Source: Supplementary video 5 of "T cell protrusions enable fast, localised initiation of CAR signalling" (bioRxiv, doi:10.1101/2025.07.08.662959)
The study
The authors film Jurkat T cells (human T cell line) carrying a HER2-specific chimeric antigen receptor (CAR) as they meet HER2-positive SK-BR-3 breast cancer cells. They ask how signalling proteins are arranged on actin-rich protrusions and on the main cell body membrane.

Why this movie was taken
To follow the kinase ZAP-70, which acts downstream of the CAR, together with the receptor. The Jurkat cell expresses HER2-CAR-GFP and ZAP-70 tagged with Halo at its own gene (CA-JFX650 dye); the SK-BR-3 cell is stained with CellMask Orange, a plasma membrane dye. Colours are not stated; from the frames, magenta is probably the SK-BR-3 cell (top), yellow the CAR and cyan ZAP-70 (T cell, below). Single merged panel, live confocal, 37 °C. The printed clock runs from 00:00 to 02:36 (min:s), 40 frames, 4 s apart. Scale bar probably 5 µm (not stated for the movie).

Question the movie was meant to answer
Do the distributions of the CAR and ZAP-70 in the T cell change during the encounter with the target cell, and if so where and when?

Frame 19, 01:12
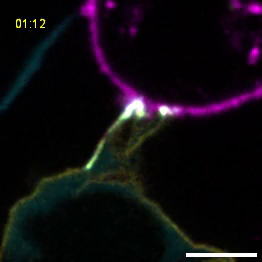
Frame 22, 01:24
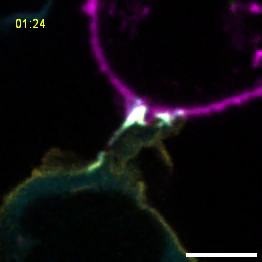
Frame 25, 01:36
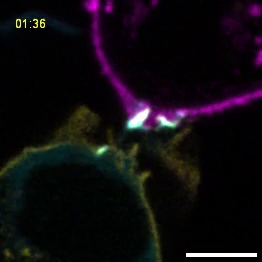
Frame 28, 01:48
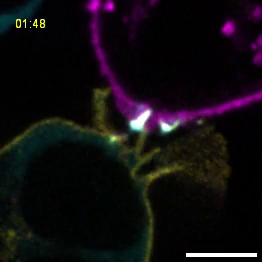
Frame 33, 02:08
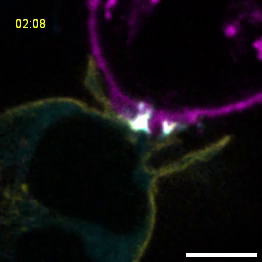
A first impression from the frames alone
Compact CAR-rich cluster carrying target membrane reaches the body edge, then dims and disappears into the contact. Seen: the rod's rear segment shortens to a spot on the body edge with a nearby CellMask speck or streak at 01:36-01:48. It is more CAR-weighted in the merge than the ZAP-70-rich contact patch, then fades by 01:52-02:00 as the body closes on the contact. Established: T cells and CAR T cells can acquire target membrane by trogocytosis. Inference: this may be an early trogocytic intermediate, in which CARs remain clustered on target membrane while ZAP-70 occupancy falls. A tether end merging back into the patch is a simpler alternative.

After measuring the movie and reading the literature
Receptor cluster slides along cell edge into contact
In one T cell, a small cluster of receptors and ZAP-70 slides along the cell edge into the growing contact with a cancer cell and merges there rather than vanishing; cancer-cell dye lies along the rod it came from, but whether membrane was pulled or torn off is untested.

The tests that would settle this, a z-stack, labelled HER2 and unclipped channels, cannot be run on this movie, and everything below rests on one cell and one event. None of five other movies opened shows it.

As the CAR T cell draws toward its target, a bright rod of CAR and ZAP-70 runs from the first contact to the base of the protrusion. The first reader noted that its rear end becomes a spot on the cell edge, with a speck of target dye, and then vanishes.

The spot is real: it is found in 13 of 13 frames from 17 to 29, and its distance from a fixed point on the contact falls from 4.5 um at frame 20 to 1.6 um at frame 29. It dims between frames 27 and 29, but does not simply vanish. A magenta-positive bridge links it to the contact in frames 28-29, and a weak shoulder stays on the contact's flank.

Target dye also lies along the rod itself in 7 of 7 frames, 18-24. After subtracting bleed-through fitted on T cell membrane, the ridge is 11-17 units, against -0.1 +/- 3.8 in 387 control spots whose maximum is 14.1. In frame 20 the excess is 17-20 where CAR is dim. Against this, the spot as a whole shows no excess above control before frame 25, row alignment biases the ridge upward, and no control is dense in CAR and ZAP-70 together. A thin strand of target membrane coated with CAR, its end folded into the contact, is my preferred but untested reading, about one in two.

Trogocytosis stays open. The link drops to near control in frames 25-26, but one optical plane cannot separate a break from loss of focus. ZAP-70 loss is not established: the unclipped ratio drops from 0.93 to 0.60 between frames 26 and 28, yet it was not falling earlier, stays twice the free-edge value, and local fits are unstable. The spot is more CAR-weighted than the contact patch, qualitatively.

Fig. 3A shows the rod and its bright end without comment, and the paper reports that target protrusions can cluster CAR. Active ZAP-70 at membrane acquired by trogocytosis is described for TCR. What is left as new is the dye along this rod and the fate of its end: a modest new case of a known kind.

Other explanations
(a) Trogocytic intermediate: the strand broke near frames 24-25 and a fragment rode on the T cell before re-contact. For: excess CellMask at the spot is above control from frame 25 while the gap is near control in 25-26. Against: bridged at 28-29 and merged; no fate after merging can be read. The decisive test, volume imaging, cannot be run. About 0.2.
(b) ZAP-70 leaving still-clustered CAR. For: unclipped C/Y 0.93 to 0.60, frames 26-28. Against: clipping in 24-27, thinning cytosol rim inside the disc, local-background fits unstable and without steady fall (1.25, 0.71, 0.71, 0.86 in 26-29), earlier values not falling. About 0.15; can coexist with the others.
(c) No target membrane: bleed-through from jointly dense CAR/ZAP-70, chroma smear of video compression, or dye exchanged into the T cell. Single-colour bleed-through does not explain the dim gap of frame 20, but the rest is not excluded. About 0.15.
(d) A T cell fold or protrusion edge moving through the single optical plane. Explains dimming and the gap, not the CellMask ridge. About 0.1.

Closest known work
Nearest opened: the source preprint (PMC12265740, opened by DOI) and its EMBO J version PMC13187322 (keyword passages): same experiment, rod visible in Fig. 3A, target protrusions cluster CAR. Left as new: CellMask along this rod and the fate of its rear end, in one cell. PMC8231098 (review, passages opened): trogocytosis depends on antigen and receptor signalling; acquired MHC:peptide colocalises with TCR and active pZAP-70. It differs: TCR, not CAR, acquired membrane persisting after APC removal, and ZAP-70 accumulating rather than falling. Seen only as search results, not opened: PMC2806835, PMC10652537, PMC4329225, PMC3936284. The search covers openly licensed papers only.

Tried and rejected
ZAP-70 loss as a robust trend: undecidable, since disc ratios fall but local-background fits are unstable, several at bounds. CellMask at the clipped spot core: discarded. Disc-averaged CellMask at the spot: not above control in frames 18-24, reported against the reading. Automatic rod-tip tracking failed in frames 13-17 and early hand positions were off the rod, so no growth rate is given. Single-colour bleed-through as cause of rod CellMask: rejected at the dim gap of frame 20. Duplicated frames: tested frames differ by 4-6 units. Target CellMask display falls over the movie (95th percentile 108 to 66), which would make late CellMask harder to see.

